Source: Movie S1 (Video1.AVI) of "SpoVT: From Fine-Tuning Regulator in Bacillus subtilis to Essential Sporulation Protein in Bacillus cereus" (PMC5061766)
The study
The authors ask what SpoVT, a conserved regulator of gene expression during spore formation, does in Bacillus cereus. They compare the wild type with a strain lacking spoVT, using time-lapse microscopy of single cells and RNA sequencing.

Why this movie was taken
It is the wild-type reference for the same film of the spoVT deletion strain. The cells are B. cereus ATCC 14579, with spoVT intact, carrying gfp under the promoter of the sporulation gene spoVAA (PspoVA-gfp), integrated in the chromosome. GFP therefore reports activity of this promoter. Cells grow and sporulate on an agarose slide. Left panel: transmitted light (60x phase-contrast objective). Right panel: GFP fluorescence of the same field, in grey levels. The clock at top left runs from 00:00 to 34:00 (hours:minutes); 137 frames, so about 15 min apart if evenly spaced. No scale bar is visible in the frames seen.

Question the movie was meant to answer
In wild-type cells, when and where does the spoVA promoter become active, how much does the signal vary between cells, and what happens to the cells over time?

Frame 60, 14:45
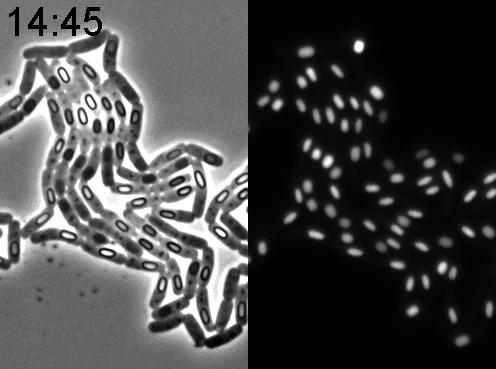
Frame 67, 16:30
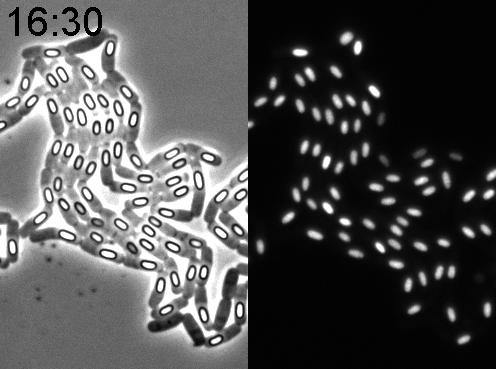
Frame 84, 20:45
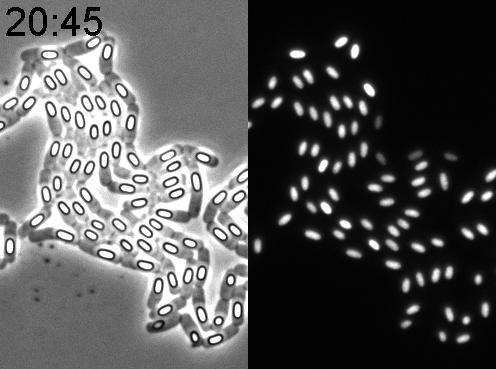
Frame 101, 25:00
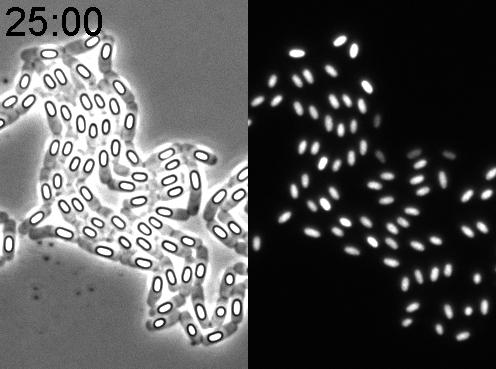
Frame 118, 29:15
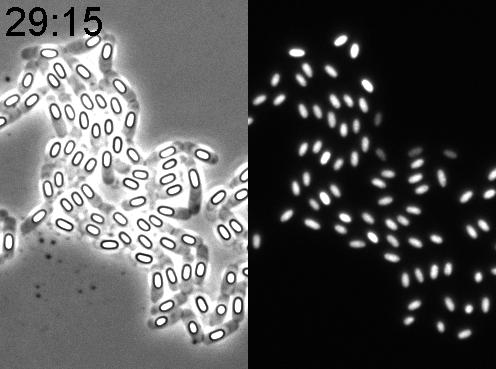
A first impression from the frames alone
Heritable-looking, stepwise-low PspoVA-gfp output in one small lineage, with normal spore maturation. Seen: four neighbouring spores at the free chain end stay much dimmer than almost all others (nearly three-fold in the notes). They keep that rank to the end and turn phase-bright by about 15:30 to 16:30, no later after GFP onset than bright ones. By the notes' tracking, all four descend from the tip rod of 04:45, and the next cell up the chain is bright. Inference: the low state arose in or before that rod and was inherited over about two divisions, more than six hours before the promoter was used. That looks more like a genetic or copy-number change in the reporter (for example loss of tandem copies) than promoter noise; an inherited regulatory state or a local medium effect is possible. If it is a reporter change, it is a hidden error source in single-cell comparisons of wild type and the spoVT mutant.

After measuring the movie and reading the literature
Dim spore family has an over-bright sister family
In one wild-type film, four related spores glow at about a third of the usual level while the four spores of the neighbouring sister family glow about 1.7 times too brightly, which would fit one cell division sharing out copies of the inserted reporter gene unequally, although no DNA was examined.

What is not tested comes first: no DNA was examined, only one wild-type film exists, and the mutant film is too clipped to check. The cause is therefore inferred.

The first reader saw four dim spores at a chain tip and suspected an inherited reporter change. The pixels bear this out and add a partner. Of 72 spores at 25:00, 4 are dim, 60 middle and 8 bright. The dim ones reach a third of the usual level, mature on time and are in focus. The bright ones clip, so I compared early levels before clipping: 4 of 4 dim spores lie below all 50 cleanly tracked middle spores, and 4 of 5 trackable bright spores lie above all 50. The early bright excess is about 1.4-fold, less than the final 1.7-fold, and bright slopes at higher grey levels barely differ from middle ones. A cruder rate test saw no bright excess.

Ancestry explains the classes. All 4 dim spores come from the tip rod of about 04:45, and all 4 spores of the adjoining rod are bright. Together the two rods match the length of the next rod along (80 against 78 px), as expected of recent sisters. The other 4 bright spores are consecutive in the lower half of that next rod; the 2 spores I could assign to its upper half are normal. So one of two pairs is reciprocal. Tracing was by eye.

The paper's Figure 3C shows the same 4, 60 and 8 spores at about 250, 727 and 1237 units under one smooth curve, unremarked in the passages read. Dim plus bright is 1487; twice middle is 1453. The reporter is a single-crossover plasmid insertion with no copy-number assay found. Similar insertions form tandem arrays in S. aureus, and unequal crossing over is an accepted cause of copy change.

My inference is that copies of a reporter array were shared unequally at one division, for example three plus three becoming one plus five. I put copy-number change at about 75% and this reciprocal form at about 50%. Against it stand the one-sided second family and the high frequency of events beside published rates. An inherited regulatory state is the main rival.

The mechanism is known, so this is a new case of a known kind. What may be new is seeing both products side by side in a live pedigree. Here the 12 unusual of 72 wild-type spores are clonal. Whether the brighter mutant carries more copies is an open question; digital PCR or long-read sequencing of both strains, and of regrown dim and bright spores, would settle it.

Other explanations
1. Inherited regulatory state or long-lived activator shared unequally (about 17%). For: could give opposite sisters, and need not be strictly reciprocal in V. Against: an unreplicated factor would dilute over later divisions and grade, yet all 4 of 4 descendants of T and of U keep one step; maturation is on time. Not excluded without DNA or a second reporter.
2. Promoter or gfp mutation in T (about 4%). For: clonal. Against: leaves U and V2 (8 bright spores) unexplained.
3. Free-end position or medium (about 3%). For: T is at the tip. Against: U on the same outer edge is bright, V2 is interior and bright, and spores next to T (20, 52, 58, 39) are middle.
4. Focus, clipping or display artefact (about 1%). Against: dim spores are unclipped and in focus, the classes separate before clipping, and the authors' own measurements cluster the same way.
5. Promoter noise (under 1%). Against: gaps between classes, and chance of about 2e-5 (dim) and 2e-8 (bright) of filling whole four-spore families (post hoc, assumes equal families).

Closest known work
Nearest: PMC9603463 (opened, passages): a single-crossover suicide plasmid in S. aureus sits as variable tandem copies that change by recombination. Same kind of insertion; measured in populations by sequencing and gels. Left as new: the change followed in a live pedigree with both daughters' outcome visible, in B. cereus, if the copy-number reading is right.
PMC5061766 (opened): plots the clusters; no lineage, sister relation or copy-number reading.
PMC12892994 (opened, passages): unequal crossing over and RecA in tandem amplification in E. coli; selected populations.
PMC12607827 (opened, passages): duplication loss rates in P. aeruginosa.
PMC6298651 (opened, passages): fluorescence proportional to gene copies in yeast; flow cytometry.
PMC9833825 (opened; keyword search found no match): copy-number reporter, known to me from its abstract only.
Searches for reciprocal gain and loss in live bacterial sisters found none; open PMC titles and abstracts only.

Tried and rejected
Peak intensity alone hides the bright class (clipping). The clipped Gaussian puts bright at about 2.9x middle; rejected as overestimate in favour of flanks and Fig. 3C (1.70x). A capped maximum-rate test did not separate bright from middle and was replaced by onset-aligned levels, which did for 4 of 5; both are reported. Movie S2 cannot be tested. A fully reciprocal account of both events fails on V1/V2. The septum profile is noisy (extra peaks at most frames), so division order rests on frames 20-23 plus viewing. Spores 3, 4 and 7 could not be tracked cleanly before clipping and are left out of that test.

